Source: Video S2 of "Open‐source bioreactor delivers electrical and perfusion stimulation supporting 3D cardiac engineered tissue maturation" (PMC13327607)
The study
The authors cast neonatal rat cardiac cells in fibrin hydrogel discs (8 mm wide, 2 mm high, with 0.5 mm punched channels) and culture them for 7 days, static or perfused (0.3 mL/min), with or without electrical stimulation (ES; 1 Hz, 2 ms pulses, 3 V/cm, begun on day 3). They compare cell content, maturation and contraction.

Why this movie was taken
It is an example of the video analysis of contraction, from one perfusion + ES construct. It is not a direct image: live microscope video was processed by digital image correlation in MATLAB. Colour gives the displacement magnitude in µm (blue low, red high), without direction. Axes X and Y are in µm; the map spans about 3.3 mm each way. The colour bar does not keep the same range throughout, so read its numbers in each frame. The printed image number reads 2 in both first and last frames and is not a usable clock. The frame interval, and whether the construct was paced or beating spontaneously, are not stated for this movie.

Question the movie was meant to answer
How much does the construct move, where, and how does this change over time?

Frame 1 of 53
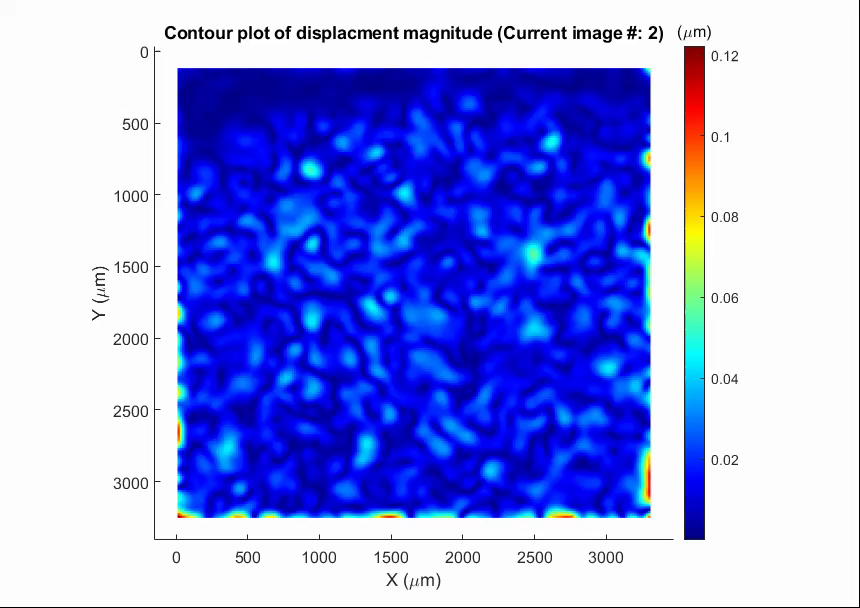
The system is a small piece of engineered heart muscle: neonatal rat cardiac cells, cardiomyocytes with the usual non-muscle partners such as fibroblasts, held in a channelled fibrin gel that was perfused and electrically stimulated. In cardiac muscle generally, an action potential opens calcium channels, the sarcoplasmic reticulum releases more calcium, and sarcomeres shorten. Gap junctions carry excitation between cells, and the fibrin passes their pull on to the surrounding gel. Calcium reuptake then lets the cells relax, and the elastic matrix helps restore their length. The movie maps the net result, how far each piece of tissue shifts, so it tests whether the cells pull together, how strongly and where.

At this moment the tissue sits at its reference position, which need not be rest: displacement is counted from one chosen image, and that image could fall anywhere in a beat. Most tissue is displaced by less than about 0.03 µm, with scattered spots near 0.05 µm, and these small patches form no coherent region such as coupled cells shortening together would produce. They probably reflect tracking noise, though tiny local motions cannot be excluded. The highest values, about 0.12 µm, hug the map borders, where image correlation is unreliable. A nearly motionless strip along one margin may be cell-poor gel or lie outside the tissue; the map alone cannot tell.

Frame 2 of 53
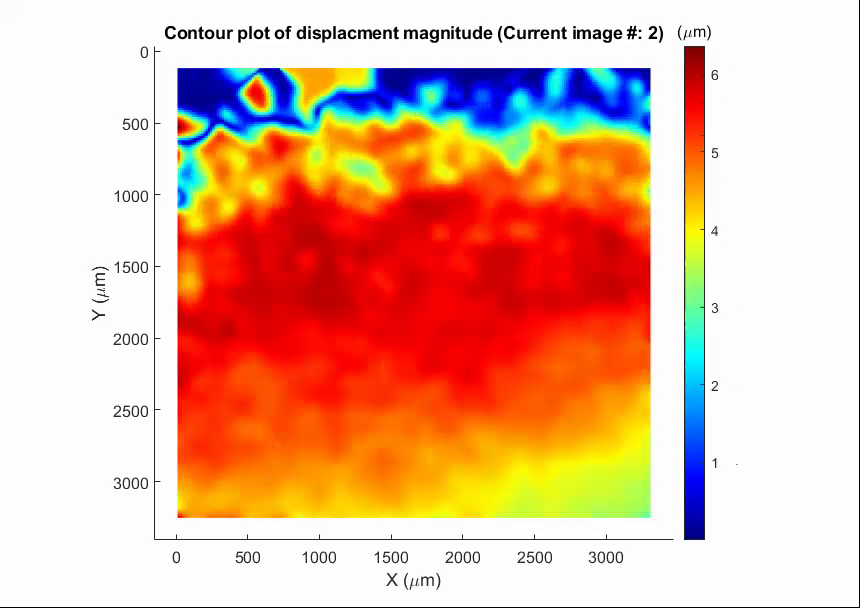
The construct is moving as one piece, probably within a beat: in one frame step most of the tissue has gone about 4 to 6 µm from its reference position, over a hundred times the tracking noise. Such broad, coherent motion fits cardiomyocytes excited almost together through gap junctions, with fibrin carrying their pull across millimetres. Magnitude does not say whether this step is shortening or recoil, no activation front is resolved, and a bulk shift of the sample could look similar.

Displacement peaks near 6 µm in a wide central band and falls smoothly to about 3.5 µm at the far corner. That gradient suggests real deformation, perhaps because tissue there is held more firmly or lies nearer a point that stays still; the most displaced cells need not be the ones shortening most.

The quiet margin noted earlier still moves mostly less than 1 to 2 µm and ends abruptly, so it probably lies outside the contracting tissue. Its isolated patches of 4 to 6 µm are probably tracking errors.

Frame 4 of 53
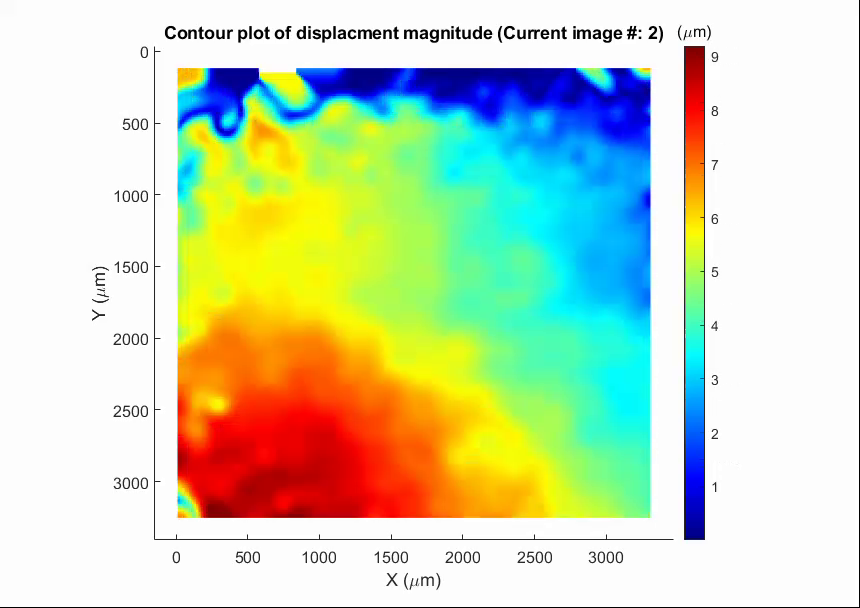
The construct has probably passed through the turning point of a beat, from late shortening into early relaxation. Over the first step it almost stopped: the map kept its pattern, with a typical change of only about 0.4 µm, and the central band held near 6 µm while tissue opposite the quiet margin slipped back to about 3 to 4 µm. In raw video of a companion perfusion + ES construct, tissue likewise slows to a near standstill at peak shortening before it recoils. The map then reorganised: one far-side corner jumped from about 4.5 to 8–9 µm, and the central band fell, down to roughly 3 µm at its other end.

A uniform sideways shift of the sample cannot explain a 6 µm difference across about 3 mm, although rotation could contribute. Probably the coupled cells pull and let go with unequal strength or timing through uneven fibrin. The magnitudes need not all rise or fall together, because tissue can pass back near its reference position as it swings the other way.

The corner that looked anchored before now moves about 4 to 5 µm and is no longer the least displaced tissue, which weakens that idea. The quiet margin stays low, mostly near 1 µm.

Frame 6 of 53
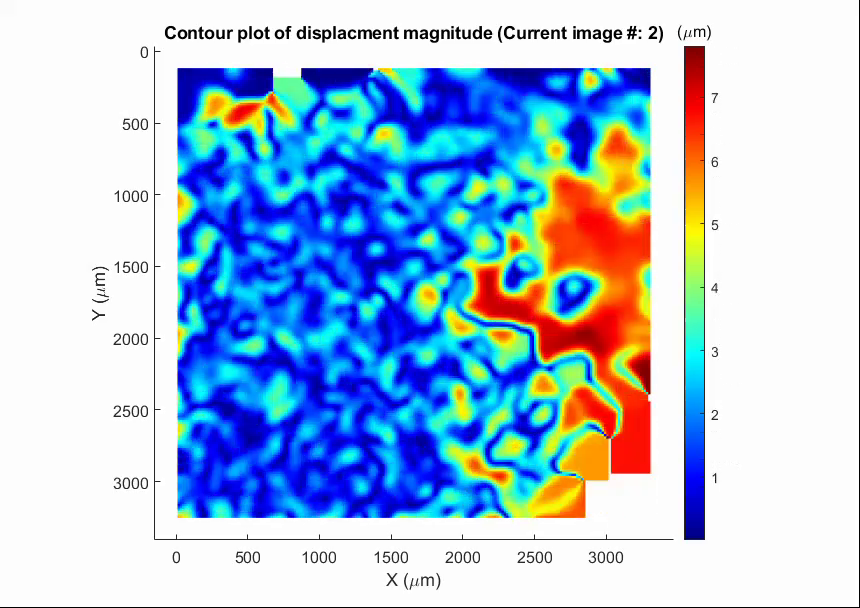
The construct is probably relaxing, and its recoil is carrying much of the tissue past the reference position and too far for the image correlation to follow. The far side, at about 3 to 5 µm before, rose to roughly 6 to 7 µm and stays there where its motion is still coherent. The corner that had reached 8–9 µm broke into patches first, and the patchiness then spread through the central band toward the far side. Shortening that continues past the reference would give the same magnitudes, but the near-standstill just before makes recoil likelier.

The patches read about 0 to 4 µm and change within 100–200 µm. Their boundary with tissue still moving 6 to 9 µm is too abrupt for one continuous gel, so this is probably failed tracking rather than islands of uncoupled cells. Large shifts, motion blur, or a change of thickness that moves cells out of focus could each cause it. The distance travelled there is therefore unknown, and probably above the roughly 8–9 µm last tracked.

The quiet margin still reads low, mostly about 1 to 1.5 µm with isolated false blocks, consistent with lying outside the contracting tissue.

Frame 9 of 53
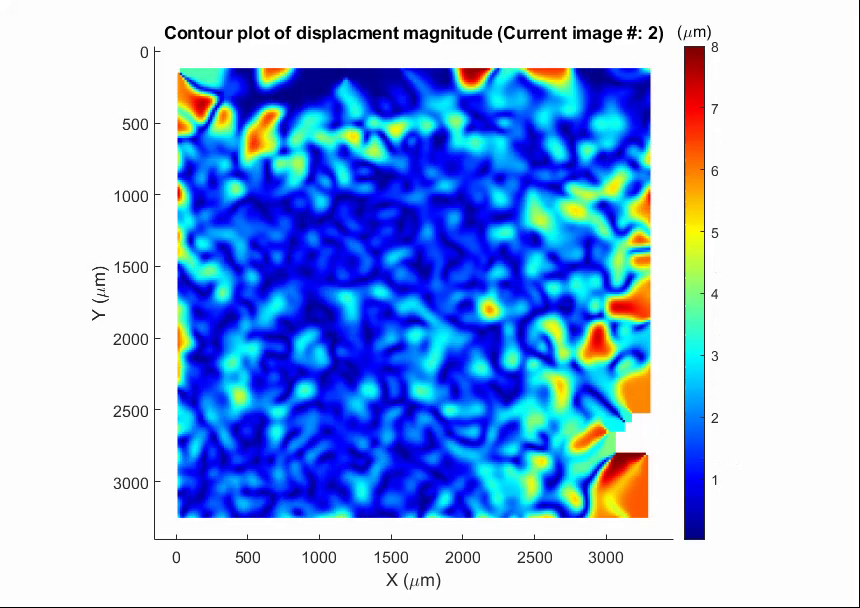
The construct's fast movement is probably ending as it settles toward rest, out of reach of the tracking. The far side, the last region moving together at 6 to 7 µm, broke up over these frames from the inside outward: a border strip reading above 4 µm shrank from nine-tenths of its area to about a third, and no coherent region has re-formed. Tissue there was probably carried by the recoiling fibrin until it too lay too far from its reference appearance to be matched.

Most tissue now reads about 0 to 3 µm in small patches. These values measure neither distance nor rest, because the matching has failed. Yet the patches have begun to keep their places from one frame to the next, which they did not while the tissue was moving fast. Uncoordinated, fibrillation-like beating should instead make them rearrange, so slowing tissue that presents nearly the same picture each time is likelier.

A held contraction would also give lasting mismatch, but in raw video of a companion construct the tissue hardly pauses when shortened and stays still when relaxed. Several 6 to 8 µm spots at the borders and in the quiet margin are isolated, so they probably are not tissue motion.

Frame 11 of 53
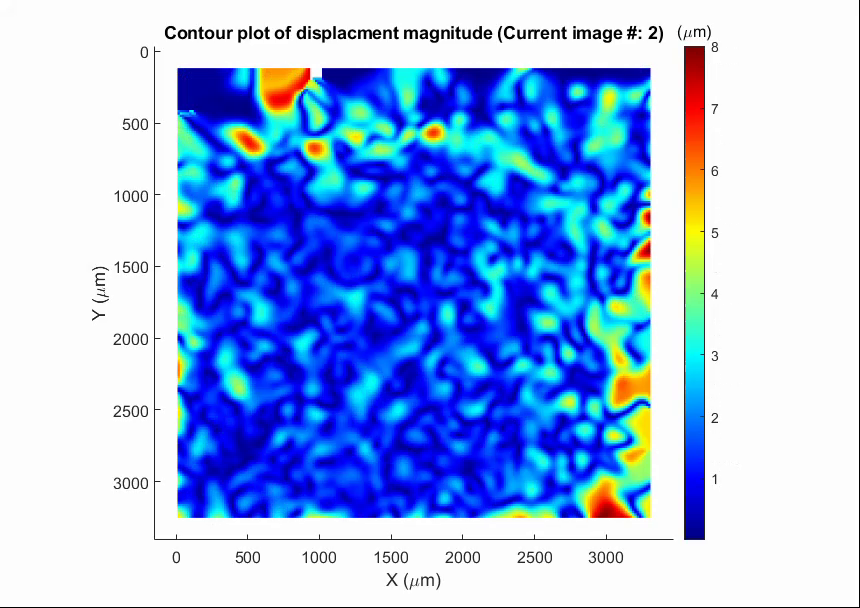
The construct is probably creeping through the tail of its relaxation, with no new phase of the beat in this interval. Most tissue again reads about 0 to 3 µm in fine patches, and much of this pattern carries over from frame to frame, as expected if failed matches are made on tissue that now moves only a little. Cardiomyocytes that have let go, with the fibrin completing its slow viscoelastic recoil, would do this; a contraction that is still held is possible but less likely.

Several high spots along the tissue's outer border, at about 5 to 8 µm, and a loose band at 3 to 6 µm beside the quiet margin recur in much the same places. The border spots cover less area than before, about a quarter of that strip, and may be the last remains of the motion tracked there or simply poor matching at an edge. The distance of the tissue from its reference position cannot be read here.

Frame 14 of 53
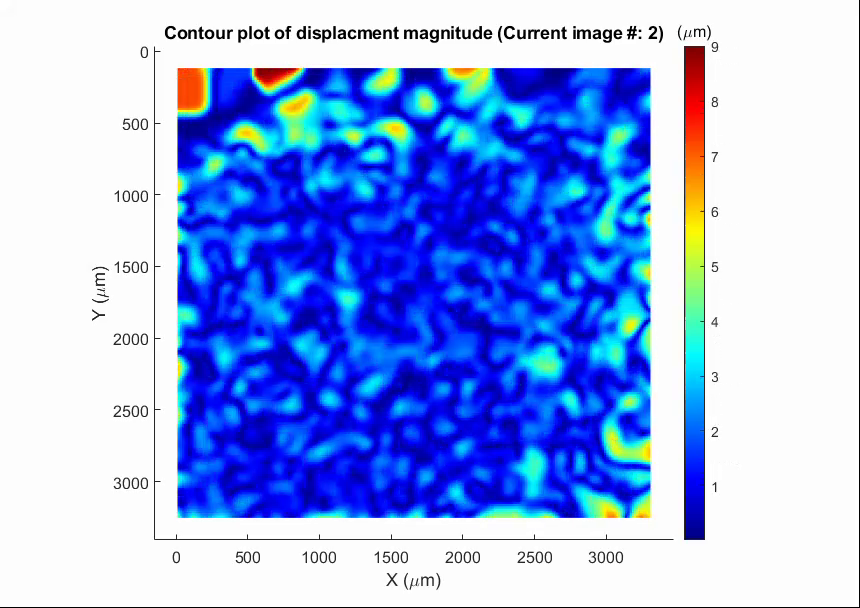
The construct keeps slowing and is probably close to its resting position, although the map cannot show rest as zero if the reference image was taken during a beat. Its interior again reads about 0 to 3 µm, looking calmer partly because the colour scale reaches 9 µm, but the patches are also more lasting: each frame resembles the last more closely than before. In cardiomyocytes generally, relaxation follows as calcium is pumped back into the sarcoplasmic reticulum, and the elastic gel then completes its return more slowly. A steady mismatch that changes less and less fits that tail.

High spots along the outer border have weakened, mostly to about 3 to 5 µm, as this last trackable motion fades. A lasting bulk shift, loss of focus or sustained contraction would also keep tracking from recovering and cannot be excluded from the map alone. The loose band beside the quiet margin persists, with isolated 7 to 9 µm blocks beyond it, which favours poor matching at edges over real tissue motion.

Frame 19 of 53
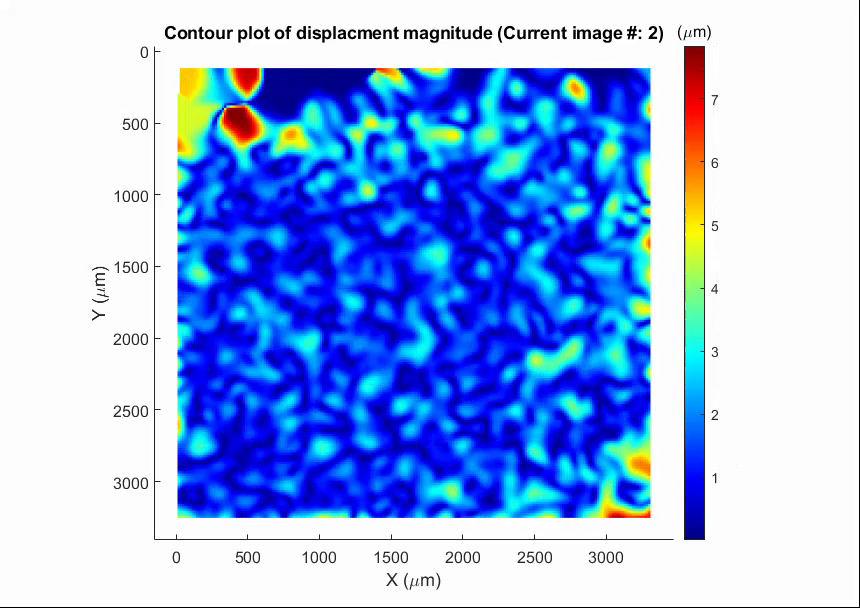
The construct is now nearly still, probably at rest between beats. Most tissue again reads about 0 to 3 µm in fine patches, and these keep their place and shape: a curved patch near 3 µm in mid-tissue recurs over the last few frames, and one near 4 µm toward the far side has lasted the whole interval.

As wrong matches, such recurring patches mean that the tissue looks much the same from frame to frame. The stillness followed a gradual slowing, as when cardiomyocytes have let go and the fibrin has recoiled. Peak shortening is an unlikely state to hold for so long: in raw video of a companion construct a whole twitch lasts about 8 to 9 camera frames, and rat engineered heart tissue elsewhere relaxes from its peak within about 0.1 s (PMC4160570). Uncoupled islands remain unsupported, since no patch shows a beat of its own.

Beside the quiet margin, 5 to 8 µm blocks still jump about and some values drop out, as expected from failed matching rather than muscle motion.

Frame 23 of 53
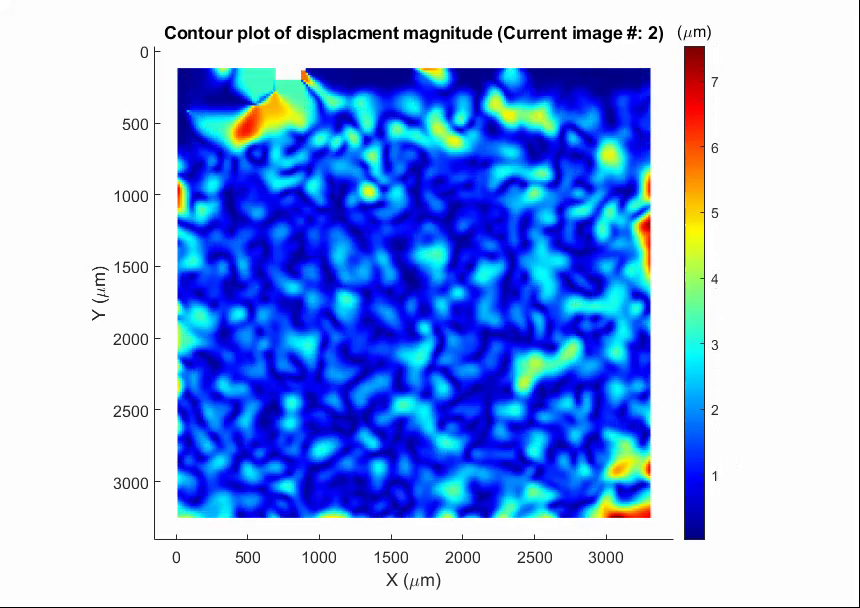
The construct shows no second beat, and its stillness is firmer: most of its interior again reads about 0 to 3 µm, the 4 µm patch toward the far side is present in every frame, and smaller patches near 3 to 4 µm recur elsewhere. Each frame resembles the one before far more than frames taken earlier in the slowing, so the cardiomyocytes are probably resting and the gel creeping only slightly. A few µm of slow creep between beats also occurs in the companion construct.

Local pull on the fibrin is not excluded: 3 µm over about 150 µm is only about 2% strain, which cardiac muscle could produce. But these patches show no rise and fall like a beat, and their lack of any coherent gradient favours failed matching. A tension held this long would be unusual for a twitch. Beside the quiet margin, 5 to 8 µm blocks keep changing and some values are missing, so they give no measure of contraction.

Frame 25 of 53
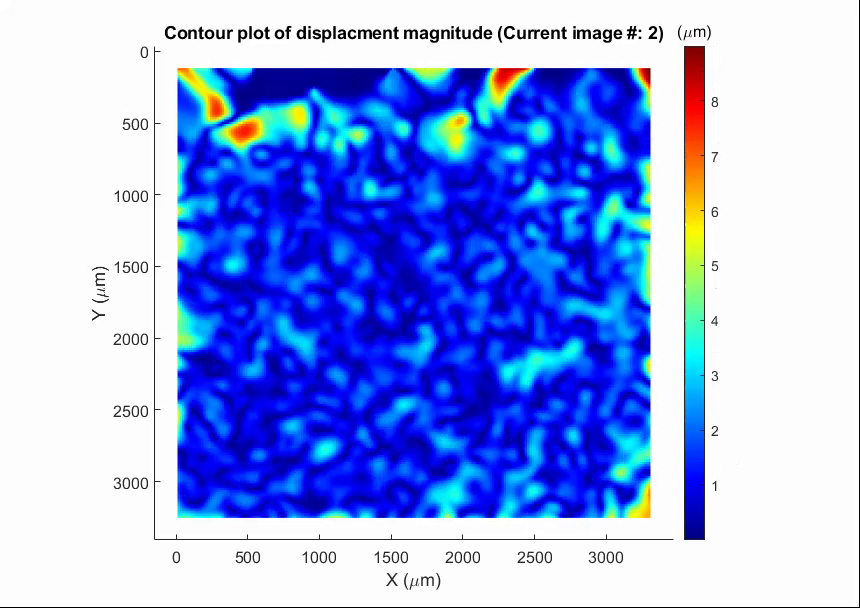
The construct shows no new beat over this interval and is probably still resting. Most of its interior still reads about 0 to 3 µm, and it looks calmer at the end mostly because the scale now reaches 9 µm.

The long-lived patch toward the far side keeps its place but reads a little lower, from about 4 to 3.5 µm, and a small spot nearer the quiet margin falls from about 4.5 to 3.5 µm. These drops are no larger than the frame-to-frame flicker of such failed matches, so they show neither tension nor its release. Resting tissue need not read near zero if the reference image was taken during a beat; the lasting patches fit cardiomyocytes that are not shortening and fibrin that is hardly moving.

Beside the quiet margin, the 5 to 8 µm blocks keep re-forming in new shapes, as expected of failed matching.

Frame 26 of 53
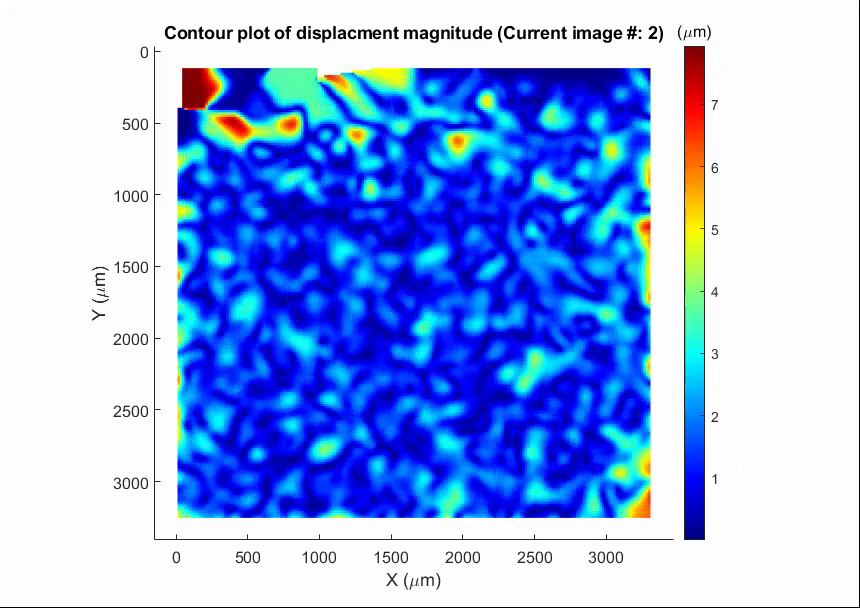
The construct shows no new beat in this single step. Most of the interior still reads about 0 to 3 µm, and it looks livelier partly because the scale now tops out near 8 µm instead of 9. The long-lived patch toward the far side stays in place but changes outline, and its brightest part is back near 4 µm, so the slight fall before was probably flicker rather than a change in the cardiomyocytes' pull on the fibrin.

Several spots of about 6 to 7 µm along the tissue edge beside the quiet margin also keep roughly their positions. That fits tissue that is moving little overall, most likely relaxed between twitches. Within the margin, flat, sharp-edged areas of about 3.5, 5 and 8 µm appear beside missing values; contracting gel should deform smoothly, so these are probably failed or filled-in matches.

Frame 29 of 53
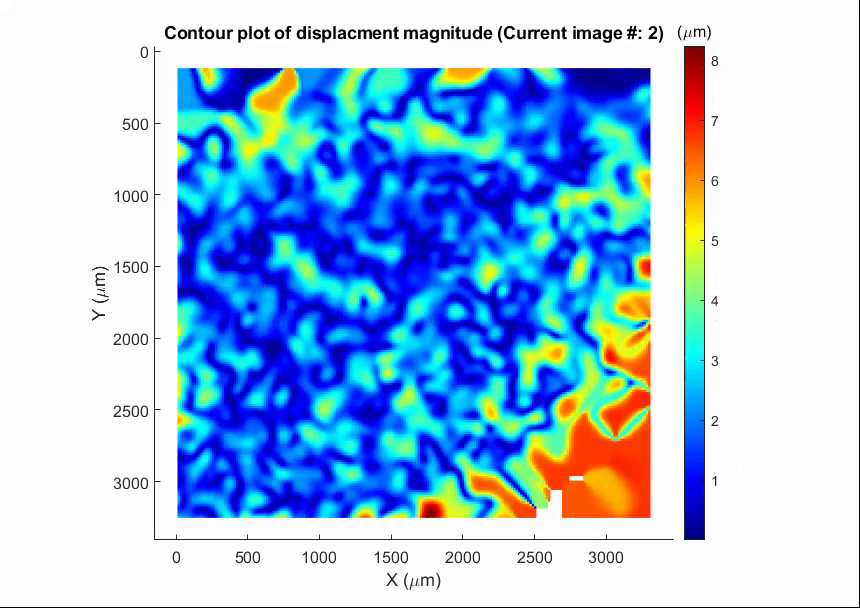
The construct has probably begun a new contraction after a long rest. Through the first part of the interval its tissue barely moved: the long-lived patch toward the far side kept its place while its surroundings flickered. Then, in one frame step, that pattern was wholly replaced across the interior, and tissue in one far-side corner began to read about 6 to 7 µm together over several hundred micrometres, with similar but broken values along the adjoining edge.

A sudden break from stillness, with no slow start, suits cardiomyocytes excited together better than relaxation, which here probably tailed off over many frames. The far side was last tracked at 6 to 7 µm before it was lost, so this corner has probably come back within range as the contracting tissue moves toward the position it had in the reference image. Release of a contraction held through the quiet frames could give the same map but would need an unusually long hold, and a bulk movement is possible. Most of the interior still reads a patchy 0 to 4 µm, so it remains untracked, and its displacement is unknown.

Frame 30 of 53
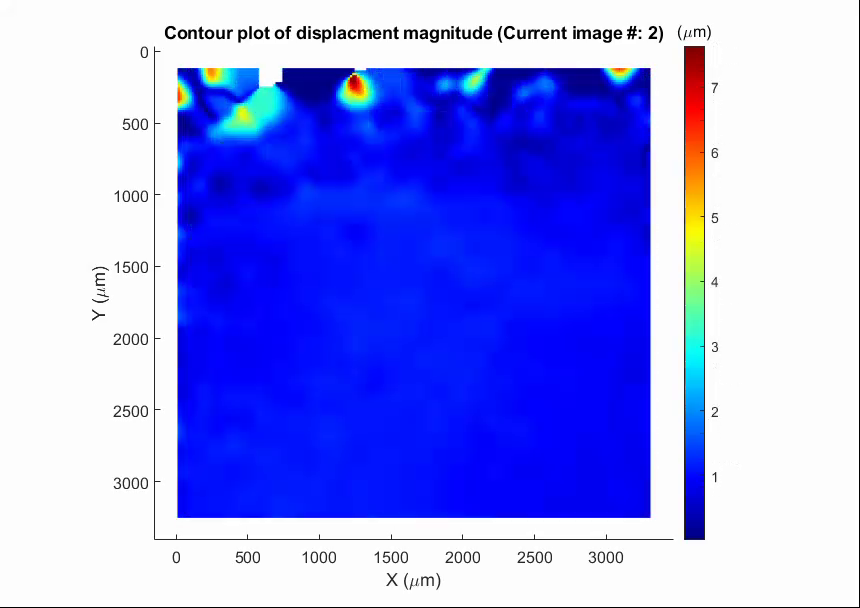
The construct is probably shortening and has come close to the position it had in the reference image. In one frame step the patchwork gave way to a smooth field of about 0.7 to 1.3 µm across the tissue, and the far-side corner fell from 6 to 7 µm to about 1 µm. From stillness to here took only about two frames, far quicker than the gradual settling that came before it, as expected when excitation switches on many coupled cardiomyocytes at once.

This supports failed tracking through the quiet phase and argues against a lasting shift or loss of focus, or the patches being uncoupled islands. It also suggests that the reference image itself was taken partway through a contraction, so near-zero displacement here does not mean relaxed muscle. A reversible bulk movement could contribute, but the uneven displacement seen earlier also points to deformation.

The nearly uniform remainder suggests a small common offset with little strain: the tissue has almost the same shape as in the reference, slightly earlier or later along its path. Isolated 5 to 7 µm spots in and beside the quiet margin are probably still false matches.

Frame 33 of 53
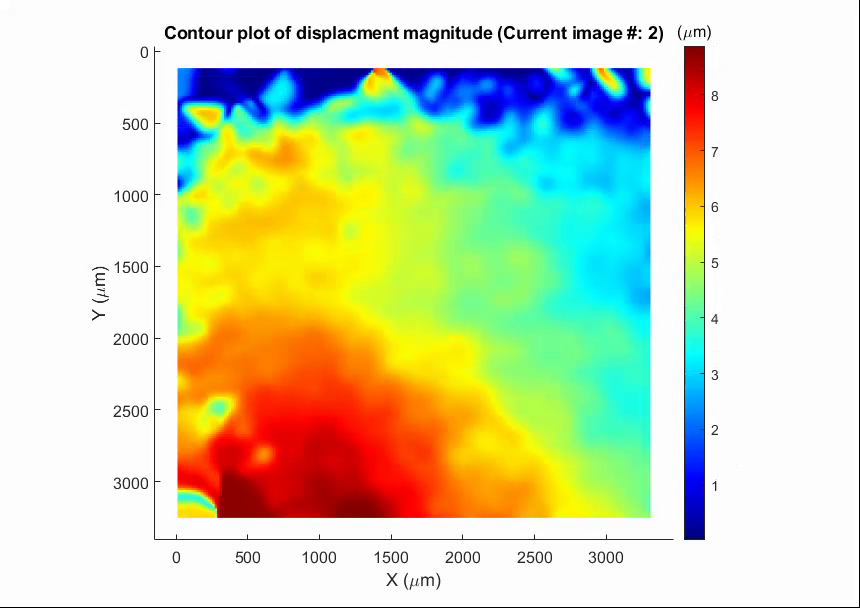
The construct has probably reached the peak of its second contraction and begun to relax, repeating the first cycle closely. In one frame step its tissue goes from about 1 µm to 5–6 µm in the central band and 3–4 µm toward the far corner. It then nearly stops, the far side slipping to 2.5–4 µm, and next one of its corners jumps to 8–9 µm while the band's opposite end falls to about 3 µm. Where tracked, these three frames match those one cycle earlier to about 0.1 µm. Such repetition fits cardiomyocytes re-excited together and pulling through the same uneven fibrin, and argues against a chance bulk shift.

The matching steps are 29 frames apart. The tissue left its long still phase about two frames before crossing the reference position, so the reference was probably taken during shortening, and the still phase is rest. Magnitude alone does not give the direction; that reading rests on the sudden start, the slow settling and the short twitch seen in raw video of a companion construct. Regular timing could reflect pacing or a spontaneous rhythm.

